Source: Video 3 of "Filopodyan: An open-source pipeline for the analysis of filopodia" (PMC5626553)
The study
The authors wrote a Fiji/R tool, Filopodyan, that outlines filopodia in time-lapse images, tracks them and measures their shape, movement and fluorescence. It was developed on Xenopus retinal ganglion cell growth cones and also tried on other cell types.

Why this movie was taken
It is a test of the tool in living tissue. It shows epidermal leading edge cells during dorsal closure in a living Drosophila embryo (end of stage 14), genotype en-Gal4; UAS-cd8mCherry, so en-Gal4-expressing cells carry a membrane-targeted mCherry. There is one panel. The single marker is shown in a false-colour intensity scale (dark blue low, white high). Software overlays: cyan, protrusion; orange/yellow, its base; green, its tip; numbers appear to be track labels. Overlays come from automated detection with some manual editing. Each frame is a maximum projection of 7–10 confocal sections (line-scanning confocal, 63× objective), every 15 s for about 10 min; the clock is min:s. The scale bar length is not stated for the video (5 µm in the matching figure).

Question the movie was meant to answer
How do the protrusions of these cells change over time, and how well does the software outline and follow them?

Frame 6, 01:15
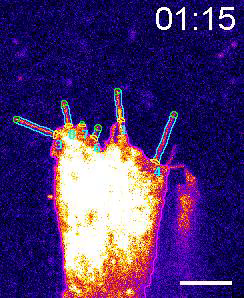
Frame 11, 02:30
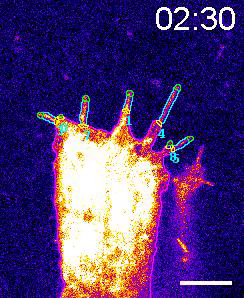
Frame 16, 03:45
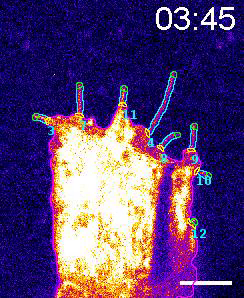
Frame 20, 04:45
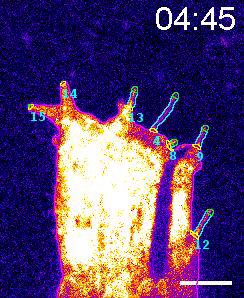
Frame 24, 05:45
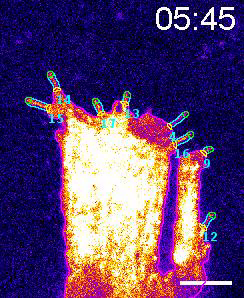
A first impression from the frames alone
Webs may form by distal bridging that encloses a hole, not only by growth from the base. Seen: a dim hollow lies inside the peak of filopodium 1 around 01:00-01:30, another lies between 1 and its neighbour at 03:15, a closed loop sits beside 13 at 05:45, a dim pocket lies behind a brighter front rim near 17 from 06:15 to 07:30, and the 4/16 gap is enclosed after the tips meet. Several later become filled sheet or a single shaft. Inference: neighbouring bundles may touch or be bridged at their far ends first, leaving a fenestra that then closes. A basally growing lamella would fill from the bottom up and would not leave enclosed holes. The notes describe single pockets but not the recurring order. Thin, out-of-focus membrane could mimic a hole.

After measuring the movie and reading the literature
Neighbouring cell spikes seem to enclose brief gaps
At five places on one fly embryo's closing skin edge, the space between neighbouring protrusions looked briefly ringed before it filled, became one spike or vanished; the images cannot show that the protrusions really touched, and the largest web grew from its base without a hole.

Epidermal cells at the dorsal-closure front carry thin filopodia and broader webs. The first reader proposed that some webs form when neighbouring protrusions bridge at their far ends and trap a hole that later closes. The decisive test, whether the protrusions touch, cannot be run on maximum projections taken every 15 s, and a simulation came out against treating the images as proof: rods that never touch, 0.2-0.4 um apart at their tips, gave pocket scores of 42-47 on average with a wide base gap. The pockets here score 38-54.

What is seen is the order in projection. In 5 of 5 named sites in this one embryo, an enclosed dim pocket appears where the previous frame had none, and at least one frame per site stays enclosed when the software's outline is treated as open. None of 67 noise minima in a comparable dim sheet scored above 30. Three sites then fill: beside filopodium 1 (frames 5-7), at frame 14, and near 17 (frames 27-31). The 4/16 gap becomes one shaft and the frame-24 arch vanishes. Three of the five enclosures last a single frame. The grey image of frame 15 in the paper supports filling at the second site. The pocket near 17 fluctuates in brightness and may be thin membrane.

These sites were chosen, not sampled, and the number of notches that filled without enclosure was not counted. The largest web, between 13 and 4, advances from the cell edge over frames 14-29 without a lasting hole. Distal bridging is therefore not the rule.

One repeat holds up in 1 of 2 other movies: in tracheal cells a loop measured as closed in two frames becomes one shaft. A second tracheal event that looked closed failed the measurement. The growth-cone bay is a by-eye resemblance.

The paper uses this movie only to show segmentation and names looping filopodia as a limit of the tool. Tip-first zipper-like fusion is already described in fibroblasts (PMC7296148). I read the sites as probable lateral zippering in a new setting, with optical overlap a serious rival and a membrane bridge untested. Fast volumetric imaging of membrane and F-actin would decide.

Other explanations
1. Optical overlap of protrusions that approach but do not touch, about 30%: supported by the simulation and by maximum projection; weakened by the later merging into one shaft or peak. 
2. Thin or out-of-focus membrane behind a brighter rim, about 15%, and the leading rival at D: pocket minima of 33-61 fluctuate and exceed background; but frames 25-26 were near background before the rim appeared. An open notch also reads 36 (frame 13), so brightness does not decide. 
3. Basal lamella growth or retraction of one protrusion, about 5% for the five sites: fits C (vanished) in part and fits the large sheet fully. 
4. Noise or drawn outline alone: rejected for the main frames (0 of 67 null minima above 30), but outline matters at D frames 30 and 32 and E frame 31.

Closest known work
PMC7296148, opened by keyword: in fibroblasts, bundle fusion 'started when tips came into contact in a zipper-like manner', with tips interlinking before merging over the length. Same: tip-first merging of neighbouring bundles. Different: cultured cells, bundles embedded in a lamellipodium, no enclosed hole in the passages read. What is left as new: a possible instance in living epidermis with a brief enclosed gap. PMC4167701, opened: lamellipodia advancing along filopodia, the basal route. PMC7665897, opened: dorsal-closure protrusion counts and lifetimes; no merging in the passages read. PMC5339884: search listing only. PMC2172658: not in the open collection.

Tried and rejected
Plain threshold hole-finding gave label-shaped false holes. A check's boxes put the minimum outside the structure at A frame 5, C frame 23, most of D and E frame 31; a check replaces them. The 3-point noise null was replaced by 67 minima. V2 filopodia 18/25 was dropped as a repeat because it failed measurement. V1 fixed-box values after frame 66 were not used because other notches move into the box. The first simulation (base gap 6 px) understated what non-touching rods can do; the wider one is used.

